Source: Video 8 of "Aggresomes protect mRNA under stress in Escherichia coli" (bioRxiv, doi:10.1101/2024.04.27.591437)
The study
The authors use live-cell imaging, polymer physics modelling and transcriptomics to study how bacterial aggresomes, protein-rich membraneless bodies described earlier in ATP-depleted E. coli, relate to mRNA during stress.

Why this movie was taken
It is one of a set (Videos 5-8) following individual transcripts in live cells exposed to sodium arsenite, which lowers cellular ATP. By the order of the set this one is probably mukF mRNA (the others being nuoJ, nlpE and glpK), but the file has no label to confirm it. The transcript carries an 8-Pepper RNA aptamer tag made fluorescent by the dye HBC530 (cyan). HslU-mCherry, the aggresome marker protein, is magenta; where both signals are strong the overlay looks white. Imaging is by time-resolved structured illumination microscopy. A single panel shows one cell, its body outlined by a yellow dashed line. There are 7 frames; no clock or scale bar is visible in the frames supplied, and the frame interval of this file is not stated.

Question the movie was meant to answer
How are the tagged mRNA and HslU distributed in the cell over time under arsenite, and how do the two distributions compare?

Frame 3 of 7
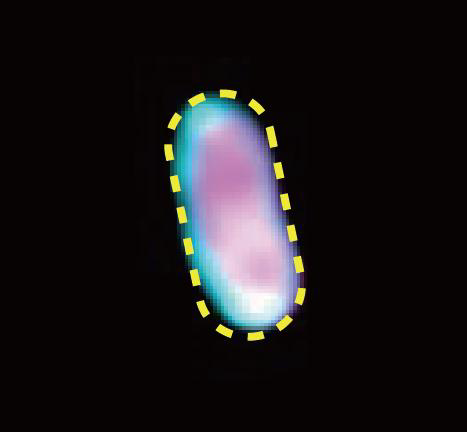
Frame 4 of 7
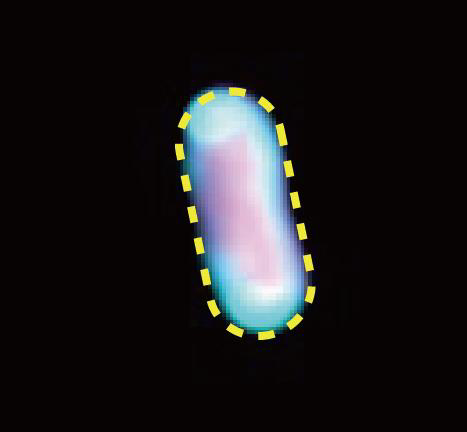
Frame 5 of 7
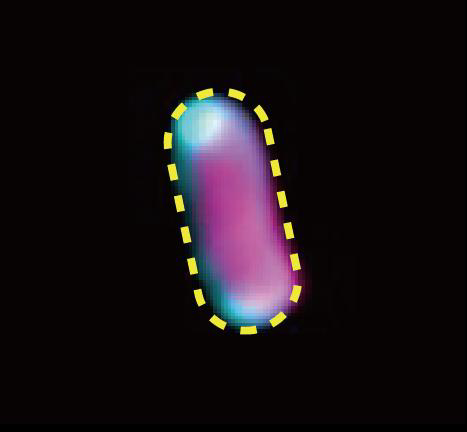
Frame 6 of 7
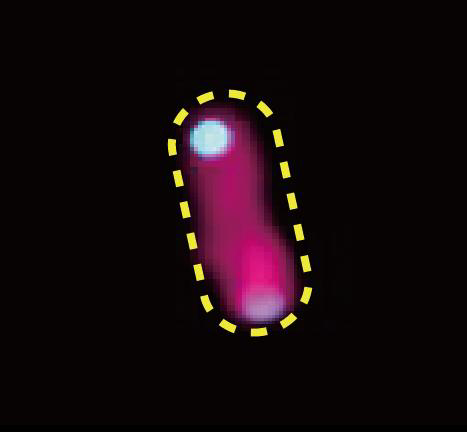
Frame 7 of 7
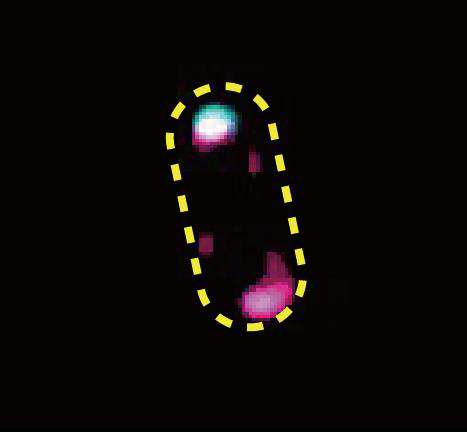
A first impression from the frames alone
The two poles of one cell seem to build shared bodies by different routes: RNA first at pole A, HslU-rich from early on at pole B. Seen: in frame 6 pole A holds a sharp, round, strong RNA body with no clear HslU enrichment. In the same frame pole B has the strongest HslU in the cell, as a broad zone with only a weak RNA focus at its polar end. By frame 7 both sites hold both molecules, but A is RNA-rich and B is mostly HslU. The RNA-first order in the notes therefore fits pole A well and pole B less simply. Inference: assembly may not follow a fixed sequence, and RNA and HslU may be clients that enter in an order set by local supply. Other explanations are saturation hiding HslU in the bright RNA body, or different focal depths at the two poles.

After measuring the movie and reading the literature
One cell's two RNA–protein bodies differ in mix
In one arsenite-stressed E. coli cell, the bodies forming at the two ends hold different proportions of a tagged mRNA and a marker protein, but the movie does not show that they are built by different routes, and none of three sister cells keeps such a large difference to the end.

First, what could not be tested: there are no raw channels, z-stacks, registration controls or repeat cells for this transcript. Cause and mechanism stay open.

When E. coli runs short of ATP, proteins and some mRNAs gather into aggresomes. The first reader proposed that this cell builds them by different routes: RNA first at pole A, HslU-rich early at pole B.

The late asymmetry is there, in one cell of one. At frame 6 pole A has a round RNA body and 66% of pole-region RNA, but 39% of HslU. The overlay alone would mislead, because bright cyan contains red. Fig. 2d prints the same cell, labelled mukF, with separate channels: at 50 min HslU has no focus at A and is brightest towards B. At 60 min both ends hold both molecules, and peak HslU is higher at A (244 v 211).

Different routes are not established. In frame 5 RNA reads 219, 98 and 191 at A, middle and B, while HslU reads 174, 188 and 205; frame 2 is similar. So RNA is polar at B too before a compact HslU body appears. Against this, frames 3 and 4 show little RNA difference along the cell and the highest HslU estimate at B, although the display is near saturation and the 20 min unmerged panel looks even. Joint arrival at B remains possible.

The sister cells warn against a rule. Across four cells RNA is clearly first at 3 of 8 poles, unclear at 2, together with HslU at 2, and almost absent from an HslU body at 1, in nuoJ. A mismatch between poles appears at some time in 2 of 3 sister cells, but at the last frame none of 3 differs by as much as 0.2 in share. In glpK the RNA share swings from 0.27 to 0.69 between frames, and it ends level with HslU at 0.71. Total signal also collapses between frames here, so display or focus may exaggerate the effect.

FISH with different labels shows clearly unequal RNA in 2 of 4 arsenite cells, so the aptamer is unlikely to be the whole cause. HokB cells look balanced.

The paper shows the asymmetry but, in the passages read, reports only gradual colocalising foci and plots cells with foci. A review has HslU early, and polar aggregation set by supply and nucleoid exclusion is known. What is left is modest: two polar bodies in a cell may fill out of step, and the difference may be temporary.

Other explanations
1. Display scaling, focus or background subtraction creates or exaggerates the difference (about 35%). For: flat-topped body, vanishing total signal, glpK swings, and near-equal shares in 3 of 3 sister cells at the end. Against: 2 of 4 arsenite FISH cells show unequal mixes with other labels, and a simple focus shift should move both channels together. Not resolvable without raw data.

2. Different routes at the two poles, as proposed (about 15%). For: HslU estimate highest at B in frames 3-6; in nuoJ the two poles do differ in order (1 of 3 sister cells). Against: RNA is already polar at B in frames 2 and 5.

3. Partly separate RNA-rich and HslU-rich condensates that dock at the poles (about 10%). For: offset halves in nuoJ, nlpE and frame 7 here. Against: channel misregistration was not tested.

4. Saturated RNA hides an HslU focus at A in frame 6: rejected by the unmerged panel.

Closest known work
Nearest opened: the source preprint (10.1101/2024.04.27.591437), which prints this cell. Left as new: only the reading of per-pole mix and order, in one cell, unmeasured in raw data.

PMC13386906 (opened, passages): aggresome review; HslU listed as fast and early, helping nucleate; RNA's role in nucleation left open. Same bodies; no comparison of a cell's two poles in the passages read.

PMC4123723 (opened, passages): E. coli aggregates at one or both poles, set by supply rate and nucleoid exclusion. Same geometry; one protein, no RNA.

PMC6642089 (opened, passages): RNA seeds and shapes engineered condensates in human cells. Same idea; other system.

PMC9934772 (abstract only): theory of compositionally distinct condensates from mismatched timescales; no bacteria.

PMC3636022, PMC5966378 (abstracts only): polar placement by nucleoid exclusion; no mRNA.

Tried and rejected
Raw red as HslU: rejected, bright cyan carries red.
Saturation hiding HslU at A: rejected by the unmerged panel.
Clean HslU-first at B: not supported (frames 2 and 5), though joint arrival in frames 3-4 cannot be excluded.
RNA-first as a general rule: rejected, clear at only 3 of 8 poles.
RNA-poor bodies dissolve: dropped, 1 of 3.
nlpE as a repeat: rejected; shares differ by 0.00-0.11 in frames 5-7.
Amounts over time: abandoned, total signal not conserved.
Positive control for unmixing: HslU in the A RNA core rises from 114 (frame 6) to 176 (frame 7), where the unmerged panel also shows a focus.
Not run: channel registration test.

